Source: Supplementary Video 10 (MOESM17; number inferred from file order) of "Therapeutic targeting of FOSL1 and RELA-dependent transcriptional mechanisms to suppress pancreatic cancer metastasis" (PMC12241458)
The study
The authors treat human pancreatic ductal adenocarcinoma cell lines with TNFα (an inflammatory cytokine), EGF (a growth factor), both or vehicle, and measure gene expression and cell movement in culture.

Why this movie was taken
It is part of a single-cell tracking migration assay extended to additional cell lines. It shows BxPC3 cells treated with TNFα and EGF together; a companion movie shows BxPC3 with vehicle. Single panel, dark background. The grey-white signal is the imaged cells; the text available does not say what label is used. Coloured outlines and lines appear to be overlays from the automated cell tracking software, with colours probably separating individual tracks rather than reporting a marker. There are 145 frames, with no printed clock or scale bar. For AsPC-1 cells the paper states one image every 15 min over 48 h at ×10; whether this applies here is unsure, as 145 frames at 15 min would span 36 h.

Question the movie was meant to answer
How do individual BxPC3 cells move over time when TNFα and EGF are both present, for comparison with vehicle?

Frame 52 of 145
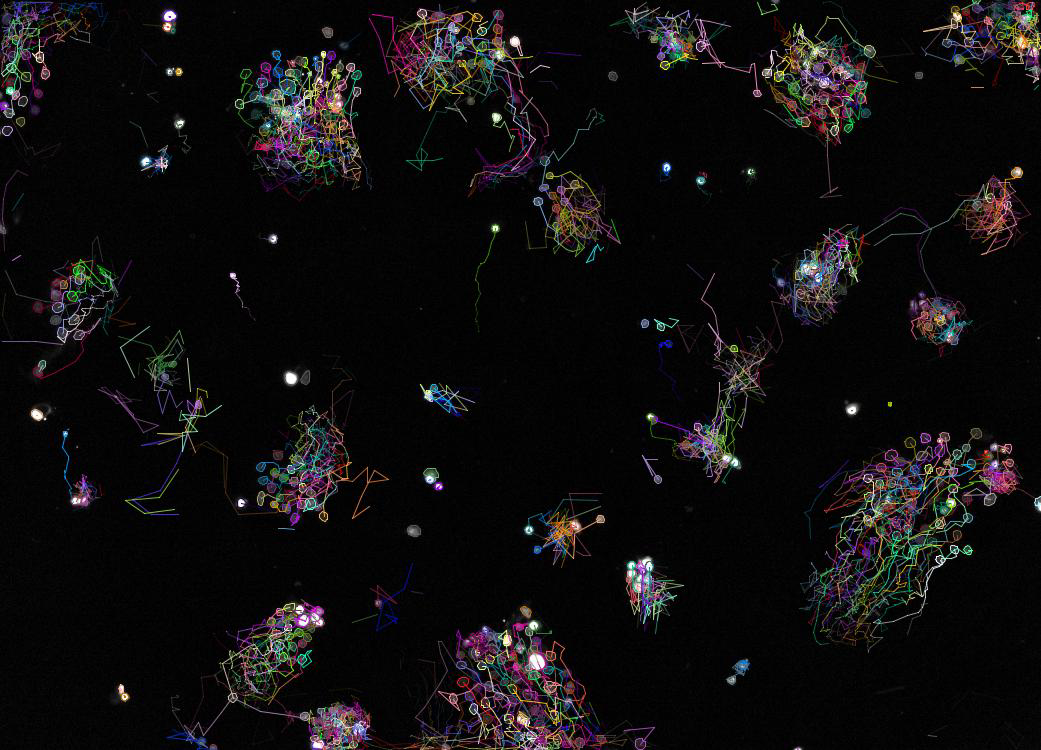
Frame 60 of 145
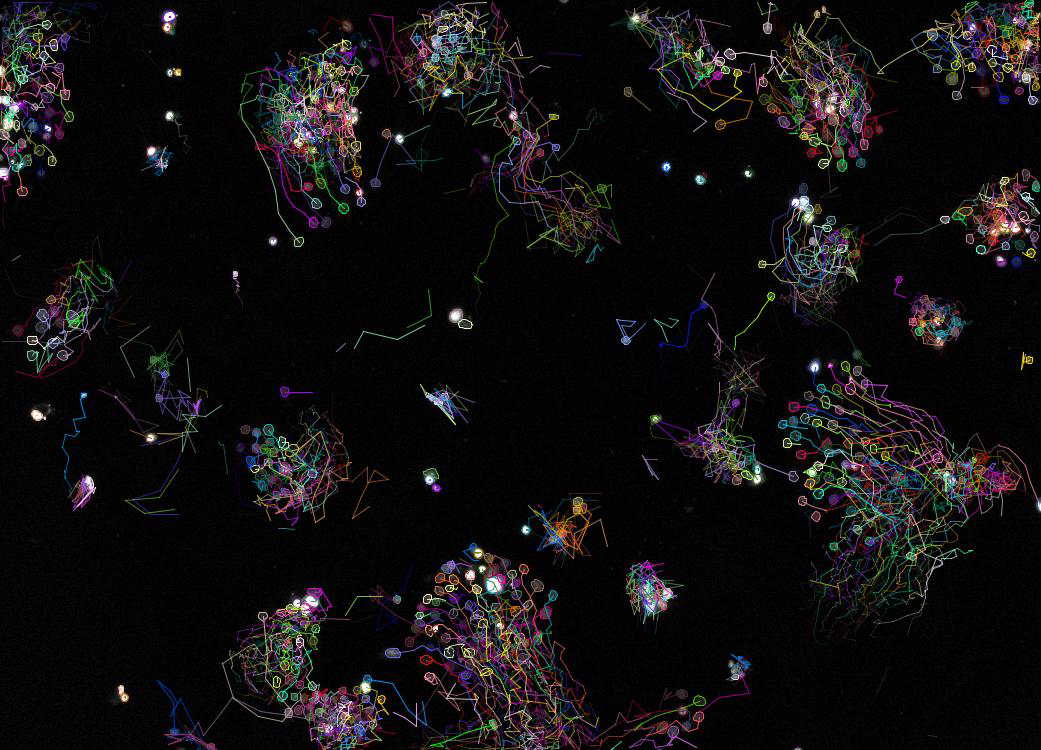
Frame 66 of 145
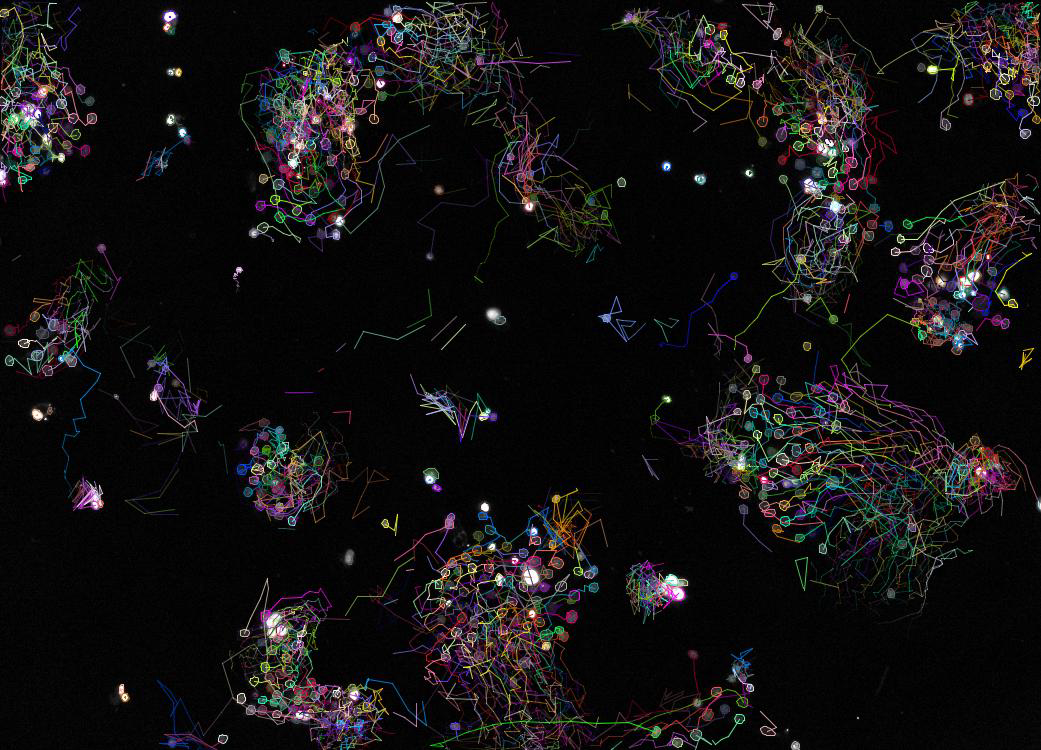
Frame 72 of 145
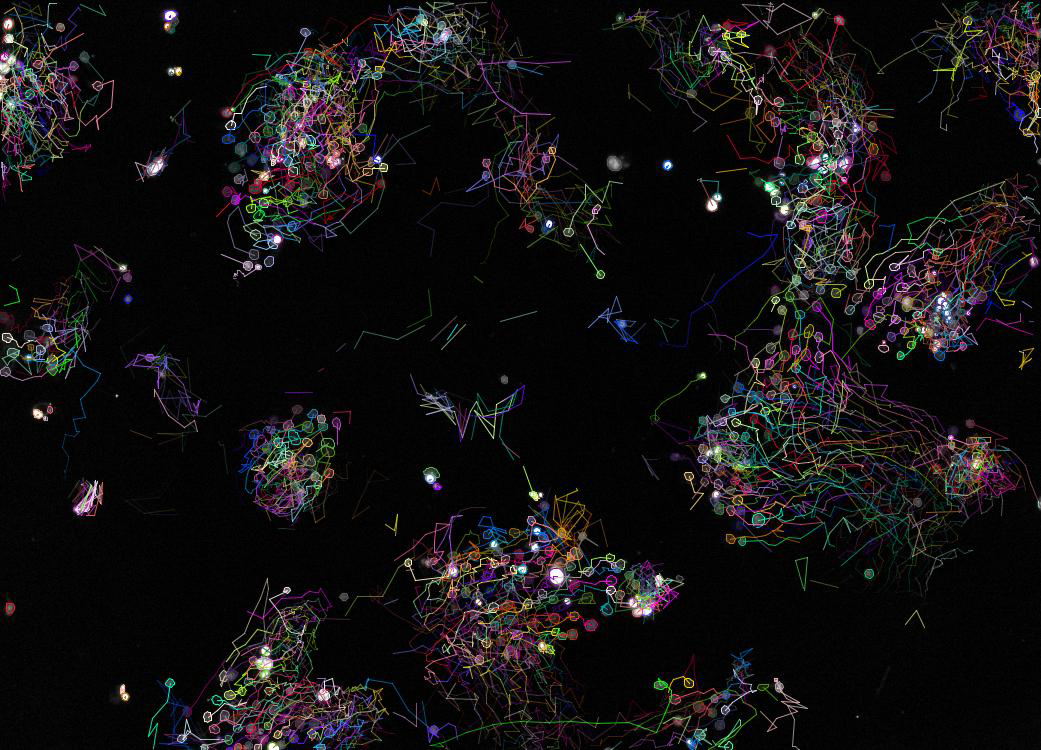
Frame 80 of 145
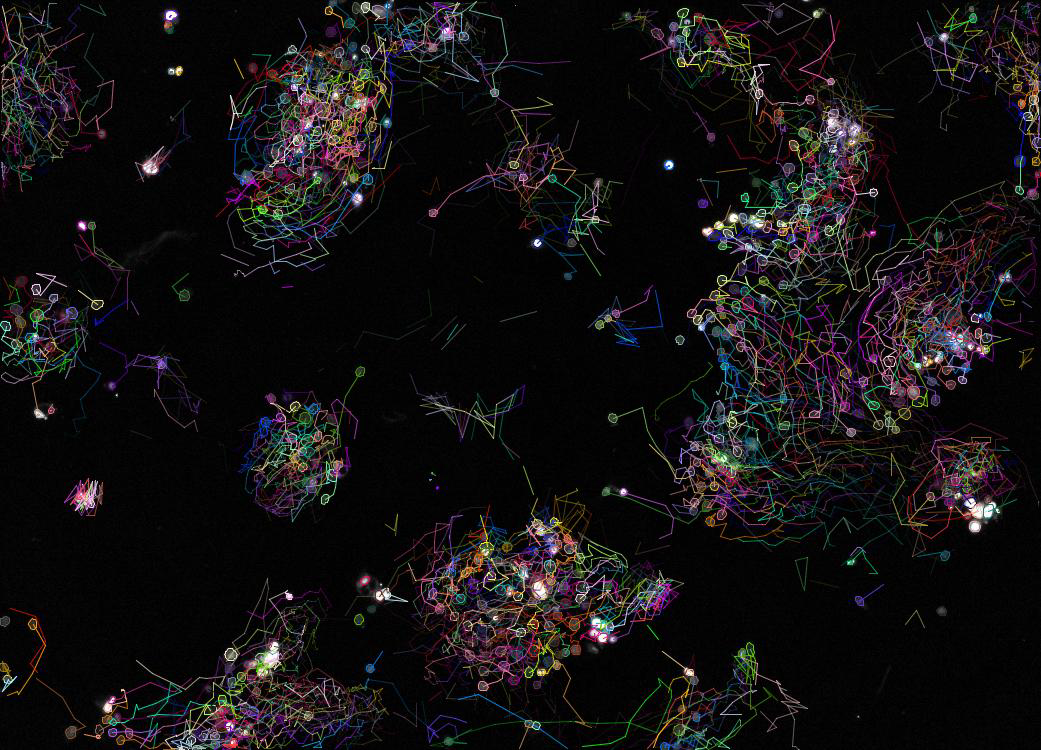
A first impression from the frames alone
A whole sheet turns sharply after touching a much smaller island and leaves it behind. Seen: the fused sheet advances toward the upper right and reaches the small edge group by about frame 52. It then swings upper-left and sideways with its nuclei in nearly parallel order, so its tracks fan out from the group, which hardly moves. Other sheets also turn after contact. Established: single cells and some epithelial groups can show contact inhibition of locomotion. Inference: a contact by a few cells may repolarise a group many cells wide, with polarity relayed through junctions. This differs from the lasting fusion seen elsewhere, so what decides between merging and repulsion is open. Pull from leaders on the free margin is an equal rival.

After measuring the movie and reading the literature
Cancer cell sheet turns after touching small island
In one treated culture, a moving sheet of pancreatic cancer cells swung round by about 140 degrees in roughly two hours after meeting a small island, but this is a single event, some sheet cells stayed with the island, and whether the touch caused the turn is untested.

Two tests that the causal claim needs are missing or failed to decide. A turn rate after contact against time-shifted controls could not be made from one field, and the order of turning across the sheet came out inconclusive. What follows is one sheet and one contact.

The movement is real. A sheet of BxPC3 cells under TNFα and EGF travels up and right, and closes the gap with a small island at frames 48-50. Cell steps rebuilt from coloured outlines give a mean heading of 34±12° at frame 49, 118±12° at 51, 161±7° at 56 and 181±6° at 63: about 140° in roughly two hours if the stated 15 min interval applies. There is no drift. The island hardly moves, but several sheet tracks stay tangled with it, so the sheet partly tears away rather than recoiling cleanly.

Did the touch do it? Timing says perhaps: the turn starts within one or two frames of contact, and the contact side loses alignment (0.2 at frame 50) while the far side stays ordered. The sheet turns again, from 179° to 118° at frames 65-67, when it reaches the next cluster. A repulsive signal relayed from the contact predicts that near cells turn first. No such wave appears. In single-frame tests the upper and left cells lead at frame 50 (p=0.002 and 0.014), but a split by distance does not (p=0.24), at frame 49 the far half points right, and nothing survives correction for 36 comparisons. At this frame rate the turn is nearly synchronous.

Against a contact cause, a coherent margin of the upper-left sheet turns through a similar angle beside empty space. Yet of 17 other patch turns in this movie, only two, both from that margin, were clearly free of contact. So turning without contact is shown, but not shown to be common. Of this sheet's three contacts, one ended in departure and two in joining.

The best account is blocking: the front stalls and a cohesive sheet flows to free space. Coincidental re-steering and relayed repulsion remain. Stalling, traction and polarity are inferred; only nuclei are visible. The vehicle movie is too slow to score, and the HPAFII turns were not checked for contact.

The paper passages and figures viewed report speed only. Collisions of epithelial monolayers and contact-set polarity in neural crest are known. What is left is one measured BxPC3 example, worth counting over many contacts, with no new mechanism shown.

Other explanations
1. Spontaneous re-steering that happened to coincide with contact, about 30%. For: upper/left cells lead at frame 50 in two of three splits (p=0.002, 0.014, uncorrected); the upper-left sheet's lower margin turns through 120-175° beside empty space. Against: tight timing; only 2 of 17 non-focal patch events inspected were clearly free of contact, both from that one margin, others being crowded, near contacts, small or ambiguous.
2. Repulsion (contact inhibition) relayed cell to cell through the sheet, about 20%. For: timing. Against: no near-first wave, though a wave faster than one frame (15 min) is not excluded; some cells stay attached; this sheet's fusion at about 37-40 and its meeting with the cluster at 64-72 ended in joining, by eye.
3. Attraction to other islands through a soluble or elastic cue, about 5%. For: the sheet goes to and joins the right-of-centre cluster. Untested.
4. Drift or mislinking, below 1%: static objects do not move.

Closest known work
PMC9276766 (opened, passages), nearest for tissue contact: homotypic epithelial monolayers collide and wider or denser tissues displace others. Same: contact between tissues changes their motion. Differs: here a free sheet turns away from a smaller island.
PMC2913244 (opened, passages), nearest for mechanism: neural crest cells change direction on collision (single cells, n=10), N-cadherin-dependent; contact sets polarity in groups, and some control explants move spontaneously in one direction. Differs: no sheet-to-island departure in the passages read.
PMC11052573 (opened, passages): Schwann cell contact inhibition; also notes turning without contact. Differs: single cells scored.
PMC5161303, PMC3773336 (abstracts only): single-cell collision outcomes. PMC11023523 (abstract only): polar order in growth-factor-exposed monolayers. PMC10483614 (abstract only): cancer clusters migrate and coalesce in 3D.
Left as new: one measured example of a sheet of BxPC3 cells turning and tearing away after meeting a small island under TNFα/EGF; no new mechanism.

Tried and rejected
My own first reading, that far cells clearly turned first and already pointed up before contact, did not survive: two-frame pools overlap, distance bins in a check show little difference at frame 50 (near 44, mid 33, far 50 with n=4), the left third was 27±38 at frame 48, and single-frame tests do not survive correction. My first claim that comparable contact-free turns are common was also narrowed: 18 patch events in this movie including the focal one, all 17 others inspected, 2 clearly contact-free; one of the 17 (frame 61) is this same sheet near its next contact. 39% of coherent patch pairs here and 24% in HPAFII turn over 90° in 8 frames, but these mix rotations, margins and small islands. Vehicle: 2312 links, median step 6.3 px, no scorable patch; no positive case there, so not evidence. Simple ring detection gave false hits; first parallel run died and was rerun.

